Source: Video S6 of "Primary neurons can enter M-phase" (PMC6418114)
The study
The authors transfect mouse hippocampal neurons, grown for 15 days in culture, with t1EK2 (a truncated Cyclin E fused to Cdk2), intended to push them back into the cell cycle. They combine this with blocking cell cycle checkpoints and test how far the neurons progress.

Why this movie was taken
It belongs to the live imaging of single neurons. The neuron expresses t1EK2, a dominant negative p53 (p53DN), topoisomerase-2α (to help separate intertwined sister chromatids), RFP (red, cell morphology) and H2B-EGFP (histone tag showing chromatin; green, can look yellow where it overlaps red). Monastrol was added on the day of transfection, to synchronise cells at prometaphase; one day later it was washed out and caffeine added to inhibit the G2 checkpoint. Single merged panel, 20x objective, frames every 15 or 30 min; the printed clock runs from 0 to 1336 min. No scale bar is given; what clock zero corresponds to is not stated.

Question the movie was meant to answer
What do the chromatin and the shape of this neuron do over time after this treatment, and is there any sign of cell cycle progression?

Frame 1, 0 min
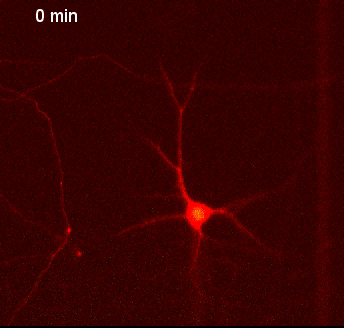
A mature hippocampal neuron is normally permanently out of the cell cycle: its Cdk activity is held low, and its microtubules support dendrites and axon instead of a spindle. Here t1EK2 supplies Cyclin E–Cdk2 activity to push the cell from G0 through G1 into S phase, while p53DN blunts the p53 response that would arrest or kill a cell with replication stress or damaged DNA. Caffeine, by inhibiting ATM/ATR signalling, should lift the G2 block on Cdk1, and the extra topoisomerase-2α should help untangle replicated chromatids. Monastrol, which blocks the kinesin Eg5, can hold only cells that have already reached mitosis. The test is whether chromatin condenses, aligns and separates, and whether the neuron rounds up or dies.

At clock zero the neuron keeps its differentiated form: RFP fills an angular soma, a thick, branching, probably apical dendrite and several thinner processes, without obvious beading or retraction. H2B-EGFP marks one roughly round, central nucleus with slightly grainy signal but no resolved chromosomes or metaphase plate, so the chromatin looks interphase-like. Histone distribution at this resolution cannot separate G0, G1, S or G2, so whether t1EK2 has already driven DNA replication remains open. The long thin processes beside it probably include neurites of other transfected neurons.

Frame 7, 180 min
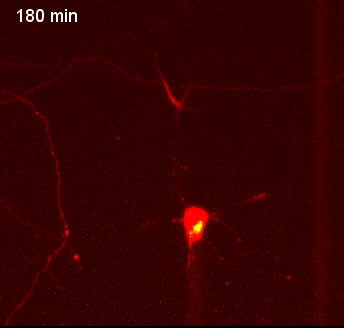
The neuron empties its dendrites and condenses its chromatin, the first change compatible with entry into mitosis. It is stable to 30 min; by 60 min a side branch of the apical dendrite and one thin process have shortened while H2B-EGFP still fills a round nucleus. By 90 min most neurites have thinned or collapsed and the histone signal is packed into a small, bright mass, roughly 60% of the nucleus's starting area, which by 180 min is elongated and off-centre, with small specks beside it. The apical shaft loses almost all its RFP by 150 min while a neighbouring neurite keeps its own, so this is not a focus effect. The RFP-bright soma does not shrink, as if it took up the withdrawn cytoplasm. The apical tip, left behind almost cut off, shrinks and then re-extends an arm.

Caffeine may have released Cdk1, which condenses chromosomes and remodels microtubules in dividing cells. Apoptotic pyknosis would also combine retraction with compaction. However, a neuron the same study filmed dying in interphase beaded its dendrites hours before its nucleus shrank, whereas here both happen within about 30 min, which favours mitotic entry. Nothing yet resolves a metaphase plate or separating chromatids. Retained RFP argues against gross membrane rupture, and the intact neighbouring neurites against general culture collapse.

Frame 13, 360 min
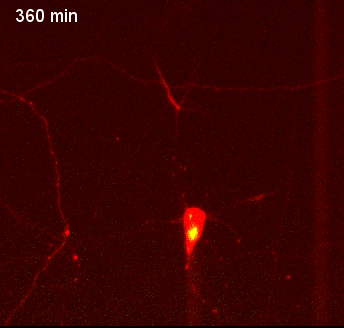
The neuron now holds its chromatin condensed without dividing it. The main H2B-EGFP mass has stayed compact since about 90 min, shifting only gradually from the side of the soma to its midline as the cell body narrows; it neither forms a convincing metaphase plate nor splits into two comparable masses. From about 270 min faint histone-positive specks come and go on its apical side, almost vanishing at 330 min, and at 360 min one stands clear of the mass. They could be stray chromosomes that have not joined the main group, micronuclei or apoptotic fragments; the clear one is far too small to be a daughter chromatin set.

Most dividing mammalian cells pass from condensation to anaphase in about an hour, so more than four hours suggests either a stalled, prometaphase-like state or pyknosis. The soma keeps its RFP and does not visibly bleb, so it has not broken up, but it tapers into a teardrop rather than rounding as mitotic cells usually do. Its taper runs into a thin, beaded basal process that becomes traceable farther from the soma, ending in a bead, so this process is extending or refilling rather than withdrawing. The other beaded neurite remnants and the apical tip persist, perhaps anchored by adhesion.

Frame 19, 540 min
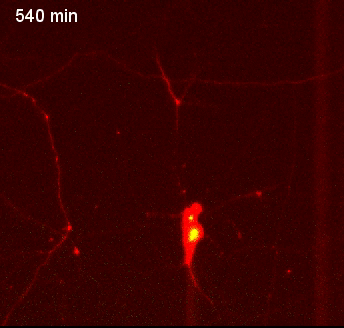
After hours of near-stasis, the neuron reshapes its cortex while a small part of its chromatin moves away from the rest, which looks like a very unequal attempt at division. The soma stays a teardrop until 450 min, when a faint string of histone-positive material reaches apically from the main mass. By 480 min the soma has shortened into a compact ovoid, the nearest it has come to mitotic rounding, and the small pieces lie against the main mass. By 510 min they appear as one discrete body, and by 540 min it sits about 1.4 starting nuclear diameters from the main mass, the large mass having shifted basally.

At 510 min the cortex bulges at the apical end and at the flank that holds the main mass, and an indentation forms between these bulges. By 540 min the soma has lengthened, RFP refills the basal process, and the indentation lies between the two chromatin bodies, where a cleavage furrow would be expected. Anaphase spindle forces and a furrow could produce this, but so could actomyosin squeezing cytoplasm and a chromatin fragment through weak cortex.

The small body covers less than a fifth of the main mass's area, and the indentation is one-sided, so neither equal segregation nor completed cytokinesis is shown. Dividing and dying cells both bleb, so the bulges alone do not favour death.

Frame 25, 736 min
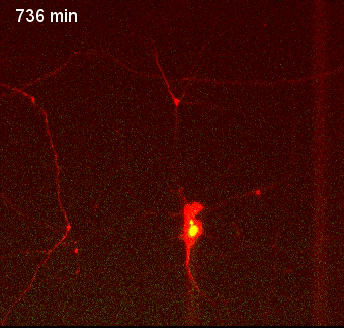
The neuron first completes, then reverses, the separation of its two unequal chromatin bodies. The small H2B-EGFP body and the large mass keep moving apart until about 600 min, when their centres are about two starting nuclear diameters apart, the small one going apically and the large one basally. The gap is already shrinking at 630 min, roughly halves by 706 min, and by 736 min the small body nearly touches the large mass. The outward phase has the direction of anaphase, but the bodies are very unequal and their return is the opposite of segregation. A persisting chromatin link or a failing spindle could let them recoil; microtubule motors, cortical contraction or cytoplasmic flow could equally carry a micronucleus or fragment. In Drosophila photoreceptor neurons forced through mitosis, kinesin moves whole nuclei after cytokinesis fails [PMC3510051].

The soma keeps its notch and lobes throughout, longer than blebs usually last, though 30-min sampling could miss turnover. The notch narrows the soma but does not cut through. By 736 min the small body has returned past it toward the main mass, so even a completed cut would no longer separate the two bodies: the likeliest reading is a stalled furrow, not cytokinesis.

A side process fills by 600 min, shortens into a bright stub by 630 min and largely withdraws by 676 min, while the basal taper thins, so cytoplasm is still being redistributed. The noisier late images prevent brightness comparisons.

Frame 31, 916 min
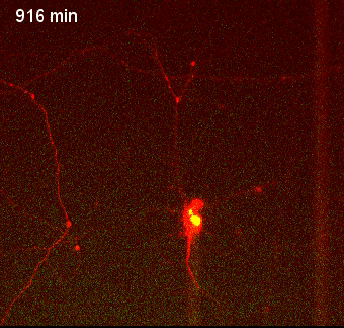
The neuron turns its undivided chromatin and begins to rebuild part of its emptied arbor. The main H2B-EGFP mass moves apically within the soma, leaving more RFP-filled cytoplasm on its basal side, and turns from lengthwise through crosswise at about 796–856 min to oblique. The crosswise stage is too thick and brief to call a metaphase plate. Motors or actomyosin flow could turn it. The small histone body stays against the mass without clearly merging, which fits a micronucleus or fragment better than late congression. The notch in the soma becomes shallower by 916 min, as a furrow that failed would.

The apical remnant lengthens one arm from about 766 min and shows a bead-tipped branch from 856 min. A very thin, sharply imaged link to the soma is traceable from about 826 min, so the dendrite had emptied rather than been severed. Outgrowth normally needs energy and working cytoskeleton. With the soma unfragmented nearly 14 h after compaction, this argues against rapid apoptosis, though not against slow degeneration. Without visible decondensation, return to interphase remains unsupported.

One thin neurite crossing the apical arbor, smooth until about 856 min, starts to gather into swellings by 886–916 min. It is probably another cell's axon, so local stress or degeneration is beginning outside this neuron too.

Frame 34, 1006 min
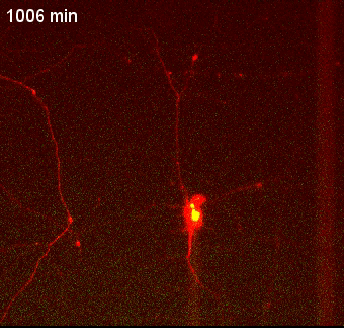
The neuron keeps its chromatin compact and undivided while its apical dendrite starts to refill, as a neighbouring neurite breaks into beads. The main H2B-EGFP mass turns gradually from oblique back to nearly lengthwise in the soma, and the small histone body stays at its apical side as a rounder, distinct dot. They shift only slightly and neither merge nor separate, as a micronucleus or fragment riding beside the main mass would; a lagging chromosome is less likely after so many hours.

The thin apical shaft gains RFP at 976–1006 min and is traceable into the soma by 1006 min, brightest at its soma end, which suggests cytoplasm entering from the cell body along surviving microtubules. The shaft was already sharply imaged, so better focus alone would not readily explain the gain. The bead at the apical branch point fades, probably as its contents disperse or move along the arms.

The thin neurite crossing the apical arbor changes over the same time from a nearly continuous line into separate swellings. Because this is gradual and its neighbours stay smooth, it is probably local axonal degeneration or transport failure rather than an imaging change.

The soma keeps its lobe and RFP without fragmenting, so slow degeneration and a stalled or failed mitosis both remain possible.

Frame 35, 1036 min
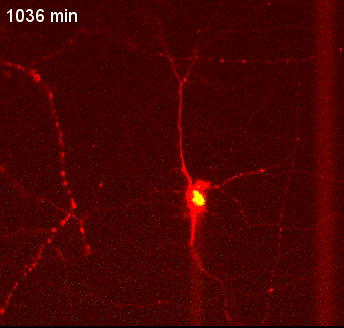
The neuron's apical dendrite fills again along its whole length, and more of its surviving arbor becomes visible. By 1036 min a smooth, continuous RFP-filled shaft joins the soma, with a beaded side process, its fine branch and a long basal process. The shaft's RFP rises about five-fold in 30 min, far more than a neighbouring neurite's. It was already a sharp, very thin line before, so it has probably taken up cytoplasm, continuing the refilling seen at 1006 min. The field also moves, distant neurites appear and noise drops, so focus or exposure exaggerates the step and probably accounts for many of the faint processes that appear at once.

The small histone body and main mass now look like one lobed mass, but brighter, saturated signal could hide the gap, so fusion is not established. A separate tiny histone-positive speck lies in the side lobe, also seen faintly there earlier. The main chromatin is undivided; its apparent area is back near that of the starting nucleus, but saturation prevents a judgement on decondensation.

A second neighbouring neurite changes from a nearly continuous line to a string of swellings. As the neurite crossing the apical arbor had beaded before the field moved, handling cannot be the only cause; osmotic or cytoskeletal stress, or spreading degeneration, would fit. The treated neuron's smooth apical shaft argues against its advanced degeneration.

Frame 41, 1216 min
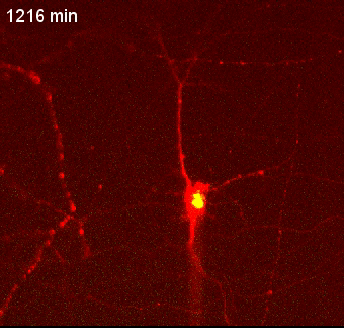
The neuron settles into a quiet state for three hours, keeping its chromatin undivided and its recovered dendrite filled. The H2B-EGFP mass turns slowly from oblique to nearly lengthwise, and by 1216 min a waist separates a rounded main body from a smaller apical lobe. That lobe is probably the earlier small histone body, still distinct, so the two apparently had not fused at 1036 min. The unequal sizes and lack of separation argue against anaphase, and a micronucleus or fragment pressed against the main mass fits better. A tiny histone-positive speck stands clear of the lobe at 1096–1126 min and lies close against it by 1216 min. The signal is too saturated to show whether the main mass has decondensed.

The apical shaft thickens further, to about its RFP content at the start of the movie, and the side lobe, side process and basal process stay in place. A dendrite that refills and holds its contents needs membrane integrity and working transport. A small swelling persists on the proximal shaft from about 1096 min, perhaps stalled cargo or local cytoskeletal stress, but beading does not spread along it. The neighbours stay beaded without obviously breaking up. This stability argues against rapid death, yet nothing shows renewed mitotic progress.

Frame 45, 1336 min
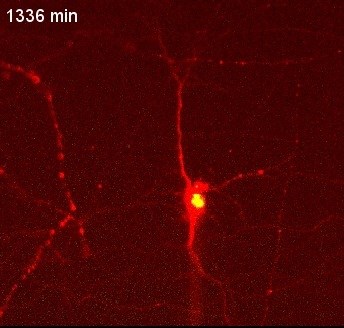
The neuron ends the recording with one main, undivided chromatin mass and a stable, refilled arbor. The H2B-EGFP mass keeps its small apical lobe. The tiny histone-positive speck that lay close above this lobe at 1216 min is clear of it again by 1276 min and remains in the soma's RFP-filled side lobe at 1336 min. This is not a new separation, as it has stood apart before; it is far too small for a daughter chromatin set and is probably a micronucleus or chromatin fragment drifting with the cytoplasm. The side lobe persists and no cell separates. The swelling on the apical shaft fades, as if its cargo dispersed, and the main processes persist.

Over about 22 h, rapid compaction with dendrite emptying favours mitotic entry. The separation of two unequal chromatin bodies with an indentation between them suggests an attempted division that then reversed, but no convincing metaphase, equal anaphase or completed cytokinesis follows. Exit from mitosis with micronuclei would fit the later calm and the refilled dendrite. Prolonged arrest or slow degeneration remains possible, and saturated histone signal hides any decondensation; spindle, phospho-histone H3, lamin and caspase markers would help separate them.

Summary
A mature neuron normally keeps Cdk activity low and uses its microtubules for neurites. t1EK2 should drive it into S phase, p53DN should blunt arrest and death, and caffeine should release the G2 block. At 0 min this neuron had a dendritic arbor and a round, interphase-like nucleus. Between 60 and 90 min its chromatin compacted to roughly 60% of its area while many dendrites emptied or withdrew, and the soma later became a teardrop. Faint histone-positive specks came and went from about 270 min. At 480 min the soma became ovoid; from 510 min a small chromatin body moved away from the main mass, reaching about two nuclear diameters at 600 min, with a one-sided indentation between them. It then returned, nearly touching by 736 min, and the indentation became shallower without cutting through. The main mass turned repeatedly but stayed undivided. The apical dendrite began to refill by 976–1006 min, was filled at 1036 min, and held to 1336 min. The late histone signal is saturated and covers about the starting nucleus's area, so late condensation cannot be judged.

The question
Partly. Compaction with neurite emptying within 30 min, and partial rounding at 480 min, favour mitotic entry without proving it. The separation at 510–600 min with a notch between the bodies suggests a very unequal, failed attempt at segregation and cytokinesis; the authors' legend also calls this M-phase entry with attempted cytokinesis. No frame shows a convincing metaphase plate, two comparable chromatin sets or a completed cut, so the neuron did not visibly divide. In the study's movies of dying neurons the dendrites bead and stay fragmented, in interphase death around a shrunken nucleus and after M-phase entry around several bright chromatin balls. This neuron instead refilled its dendrite and kept one main mass, which argues against rapid death. Mitotic exit without division, leaving a lobed nucleus and micronuclei, fits best; prolonged arrest or slow degeneration remain possible. H2B-EGFP cannot show DNA replication, so the cell cycle stage is not settled.

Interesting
First, the small chromatin body moved out and came back over about four hours. A chromatin bridge pulling it in, a failing spindle, or cytoplasmic flow could explain this. I am confident of the movement, unsure of the cause. Imaging a spindle marker and anillin every few minutes, with centromere and lamin B1 staining afterwards, would separate these.

Second, the apical dendrite lost nearly all its RFP by 150 min and regained about its starting content by 1216 min. Neighbouring neurites kept their signal during the loss, and the thin shaft was sharply imaged before refilling, so I am fairly sure the change is real, although refocusing at 1036 min blurs its speed. Shared Cdk1 control of chromatin and microtubules could explain loss at mitotic entry and recovery at exit. A microtubule marker, a Cdk1 sensor and a Cdk1 inhibitor would test it.

Third, a neurite crossing the apical arbor became beaded gradually from about 886 min, and another by 1036 min, while the treated neuron's shaft stayed smooth. I am confident of the beading, not its cause: osmotic or mechanical stress, or local degeneration. Logged medium changes, calcium imaging and untransfected controls would help.

